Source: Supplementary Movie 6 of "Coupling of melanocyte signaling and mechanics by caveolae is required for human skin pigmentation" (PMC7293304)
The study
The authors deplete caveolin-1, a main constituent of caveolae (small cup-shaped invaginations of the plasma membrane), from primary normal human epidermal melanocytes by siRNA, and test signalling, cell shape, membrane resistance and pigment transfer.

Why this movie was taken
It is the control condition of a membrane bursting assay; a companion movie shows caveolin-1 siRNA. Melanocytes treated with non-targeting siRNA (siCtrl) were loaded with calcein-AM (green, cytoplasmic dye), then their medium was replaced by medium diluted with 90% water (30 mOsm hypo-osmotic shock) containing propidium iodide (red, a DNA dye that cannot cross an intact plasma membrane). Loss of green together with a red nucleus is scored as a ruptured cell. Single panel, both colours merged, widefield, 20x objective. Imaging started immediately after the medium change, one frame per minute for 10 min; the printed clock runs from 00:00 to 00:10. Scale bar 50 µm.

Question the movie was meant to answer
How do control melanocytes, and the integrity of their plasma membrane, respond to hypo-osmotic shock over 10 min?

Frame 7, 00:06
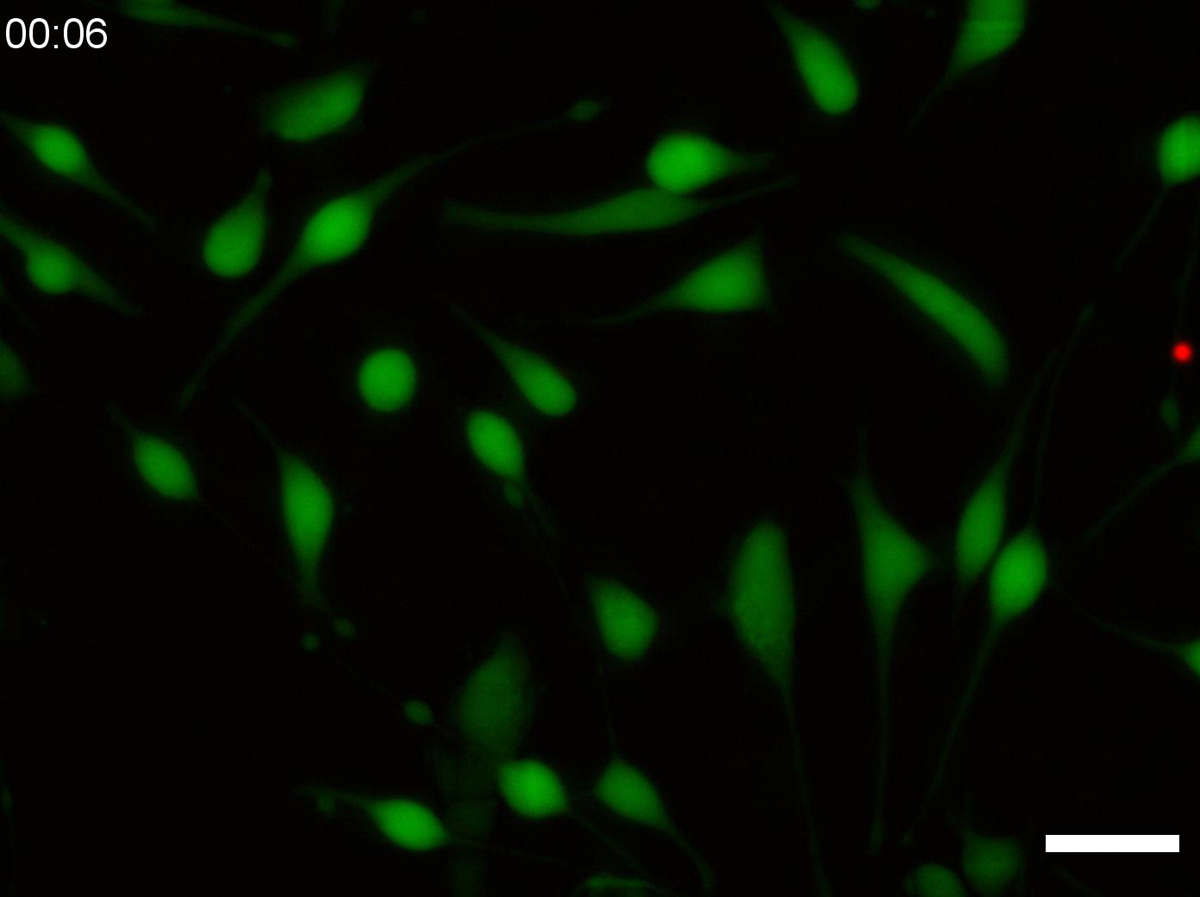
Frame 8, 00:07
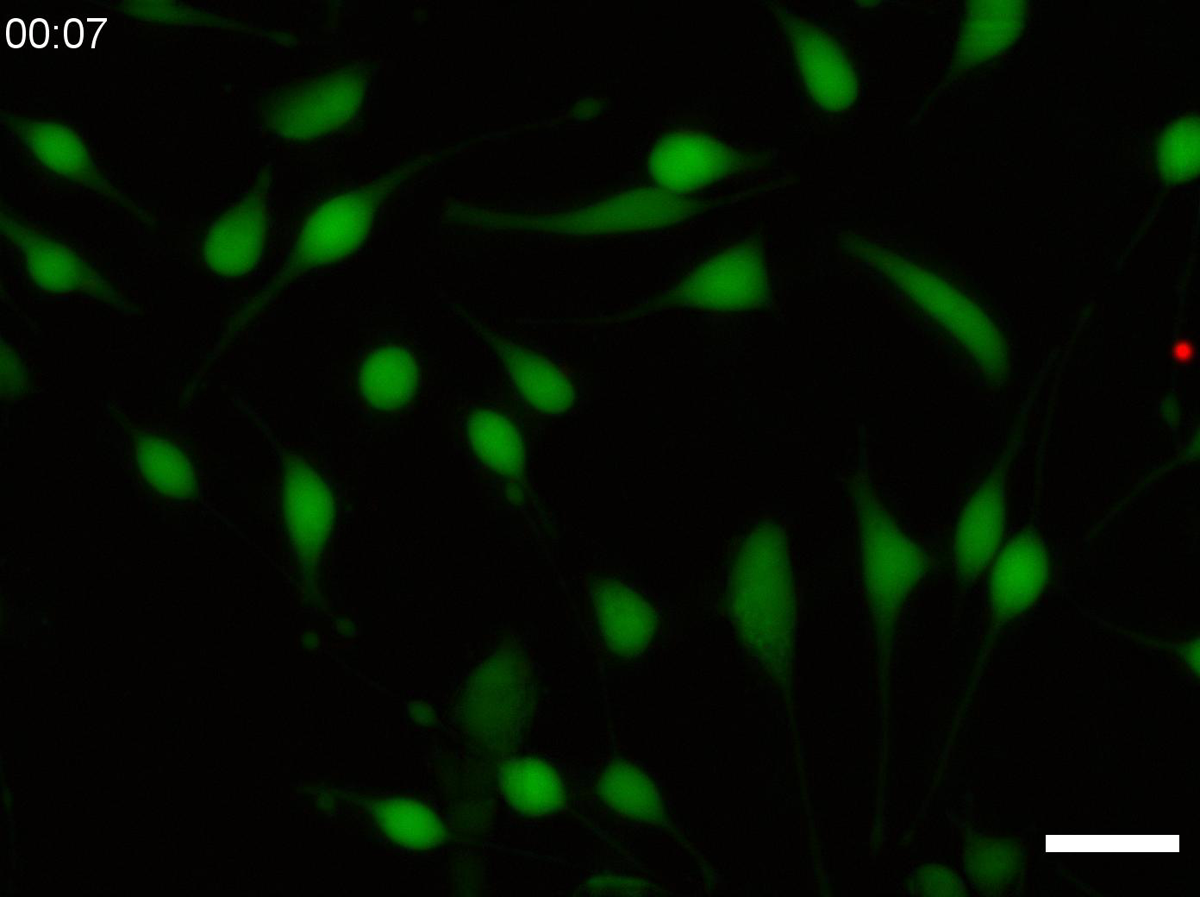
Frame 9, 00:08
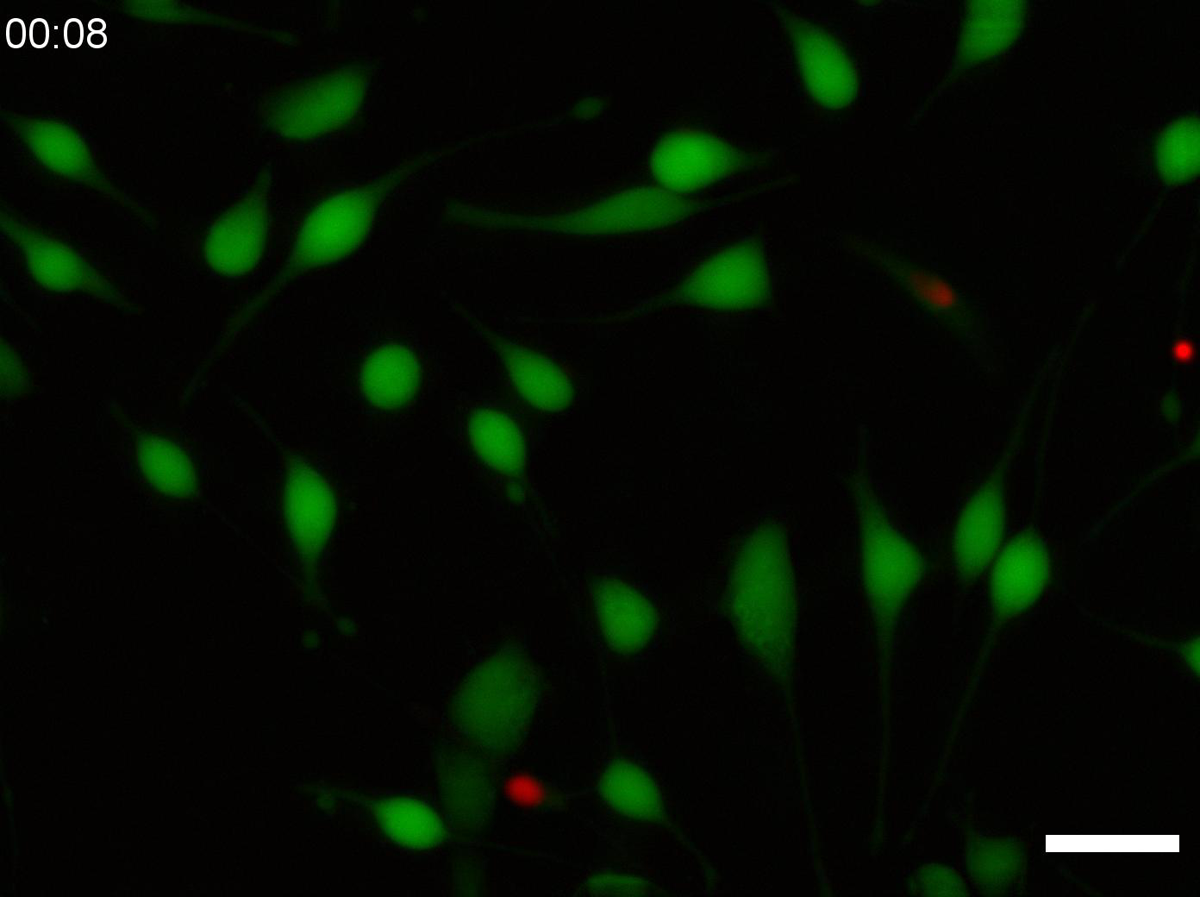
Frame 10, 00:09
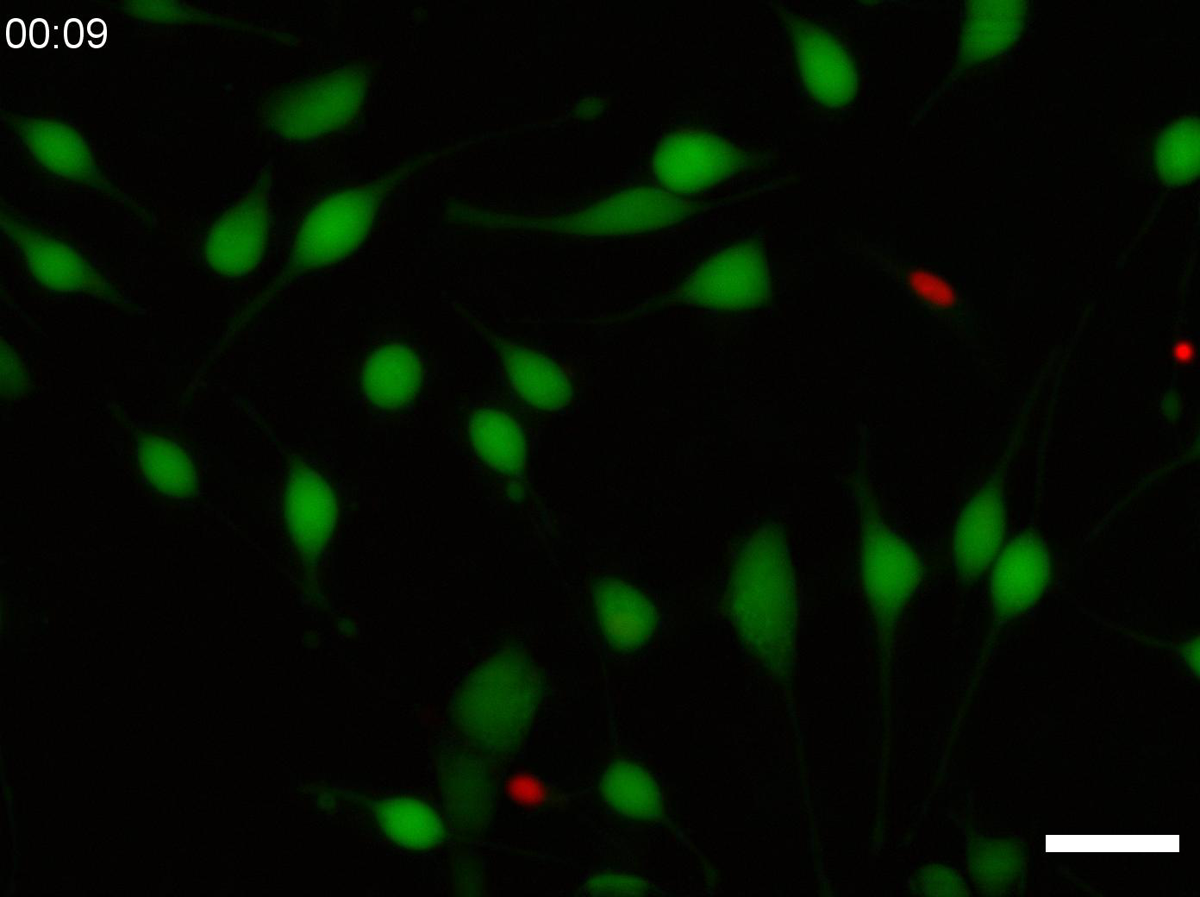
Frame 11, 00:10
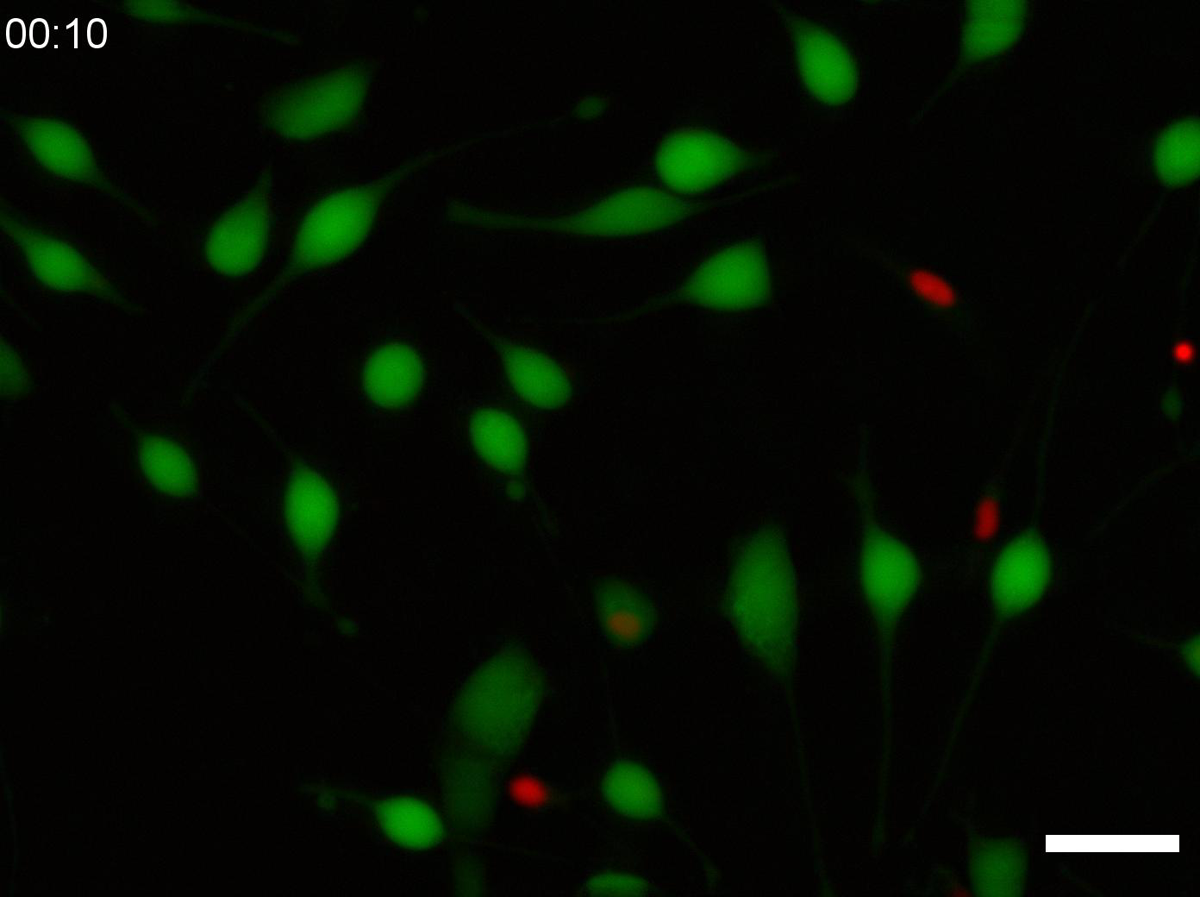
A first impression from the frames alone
The cell body and its dendritic beads lose dye in sequence, so a beaded dendrite may be a partly isolated compartment. Seen: the compact cell's body and its nearer bead have emptied by 8 min, the far bead still holds calcein then and fades only at 9 min, and a neighbouring bead from an intact cell stays lit. Inference: the beads remain connected to the cell body, but the narrow threads delay exchange, so a pearled dendrite could briefly keep its tip cytoplasm separate from a ruptured body. This matters for a cell that exports pigment through its dendrites. Alternatives are a separate later tear in the far bead, or beads that belong to different processes.

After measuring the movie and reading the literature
A dendrite's tip bead outlasts its burst cell
When one swollen human pigment cell burst, its body and the nearer bead on its thread-thin dendrite lost their dye within a minute, while the bead at the tip took about two more minutes to fade; slow drainage through a narrow thread would explain the tip, but this was not tested.

The decisive tests, second-scale imaging and bleaching of a single bead, cannot be run on these files, and the one second two-bead process available went against a distance rule. What follows is one cell, the only one of four rupturing in this movie that carries separate beads on a thread.

In 30 mOsm medium some thin melanocyte processes collapse into beads on threads. The compact cell has one smooth dendrite in the first frame; a minute later it is a near and a far bead joined by a thread still visible at 7 min, so ownership is well founded.

The reader's sequence is real. Between 7 and 8 min the body loses its calcein and its nucleus turns red. The near bead loses at least 95% in that minute. The far bead holds 84% at 8 min, 40% at 9 and 9% at 10, so its loss starts in the minute of rupture, not at 9 min. Five beads or buds on intact cells stay level, although some process ends elsewhere fade slowly with no red nucleus nearby.

The far bead dims without narrowing, as exchange through a thread would give, and a rough estimate with an assumed diffusion coefficient gives tens of seconds, close to a fitted 62-70 s. I put slow drainage of this bead at about 55%. Against it, the loss accelerates, and whole bodies can leak over two frames with no thread involved, so a later local tear remains open. The near bead cannot have drained by its thread: it would need about 7 s, and that thread is not measurably thicker than the far one. A tear on or near the near bead, or flow, is likely.

In the caveolin-1-depleted movie, dye outlasts the body in two of two beaded processes: one bead keeps 96% and then 23% as its body falls to about 45% and under 10%; in the other, swellings keep 54% and 42% when the presumed body is already empty. But there the distal swelling loses more than the proximal one. The full order thus holds in one of two two-bead processes.

The paper scores rupture per cell and shows first and last frames only; its supplements do not show the order. Beaded dendrites that stop calcium spread are already known, as are osmolarity-sensitive pearled axons and this assay in myotubes. What remains is a small new case. The link to pigment export is untested: the shock is extreme and melanosomes are not imaged.

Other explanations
1. Tear at or near the near bead or proximal dendrite, emptying body and near bead together; far bead may still drain by thread. About 40%, and compatible with the leading account of the far bead. For: the near bead empties too fast for its thread; a weak red patch on it at frames 9-10. Against: core red values are within compression noise; emptied processes elsewhere also show faint red.

2. A separate slow tear in the far bead soon after. About 30%. For: accelerating loss; bodies without any thread also leak over two frames or more (cell 932,287: 105, 25, 13; cell 623,623: 111, 107, 59); process ends fade in cells with no red nucleus nearby. Against: onset coincides with rupture; 0 of 5 intact-cell beads or buds fail.

3. Bulk flow rather than diffusion. About 10%; may account for the near bead. Against for the far bead: no shrinkage.

4. Far bead from another cell. Under 5%: frame 1 shows one process.

5. Bleaching, focus, display or compression. Under 3% for the order; adjacent bead steady. Black-level clipping could exaggerate the late acceleration.

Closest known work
Nearest opened: PMC12502544 (passages). Beaded neuronal dendrites stop the spread of calcium signals and hyperosmotic treatment reduces beading. Same: beading partly separates a process. Differs: excitotoxic beading, calcium signals, no burst cell or draining dye.
- PMC11706780 (opened, passages): axons as pearls on a string, set by membrane mechanics and changed by osmolarity. Differs: neurons, nanometre scale, no rupture or drainage in the passages read.
- PMC6488599 (opened, passages; the assay's source): same 30 mOsm calcein/PI assay in myotubes, burst fraction and time; no beads or within-cell order in the passages read.
- PMC7341838 (abstract only): beading and caliber variation change diffusion along axons.
- PMC5133614 (abstract only): melanosome transfer by vesicles; different question.
Left as new: one melanocyte dendrite in which the tip bead keeps dye for 1-2 min after the body bursts. Ten searches of titles and abstracts found no report of it.

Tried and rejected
- Strict distance rule: holds in 1 of 2 two-bead processes. In Movie 7 process B the proximal swelling falls to 54% of its integrated green (86,831 to 47,176), the distal to 42% (17,704 to 7,374) in the same interval. The distal one had also been dimming since frame 5.
- Thread drainage for both main-movie beads: rejected for the near bead. My earlier estimate that its thread is 2-3 times brighter did not survive a local background subtraction.
- 'No intact cell loses dye from its processes': too strong; several process ends fade. Kept only for 5 verified beads or buds.
- A further Movie 7 spot at (527,595), 14.8, 5.0, 1.7, lies on a process shared by touching cells; owner unclear, not counted.
- Squeezing-out for the far bead: no shrinkage. Bleaching or defocus: adjacent bead steady.
- PI in the beads as a clock: within compression noise.

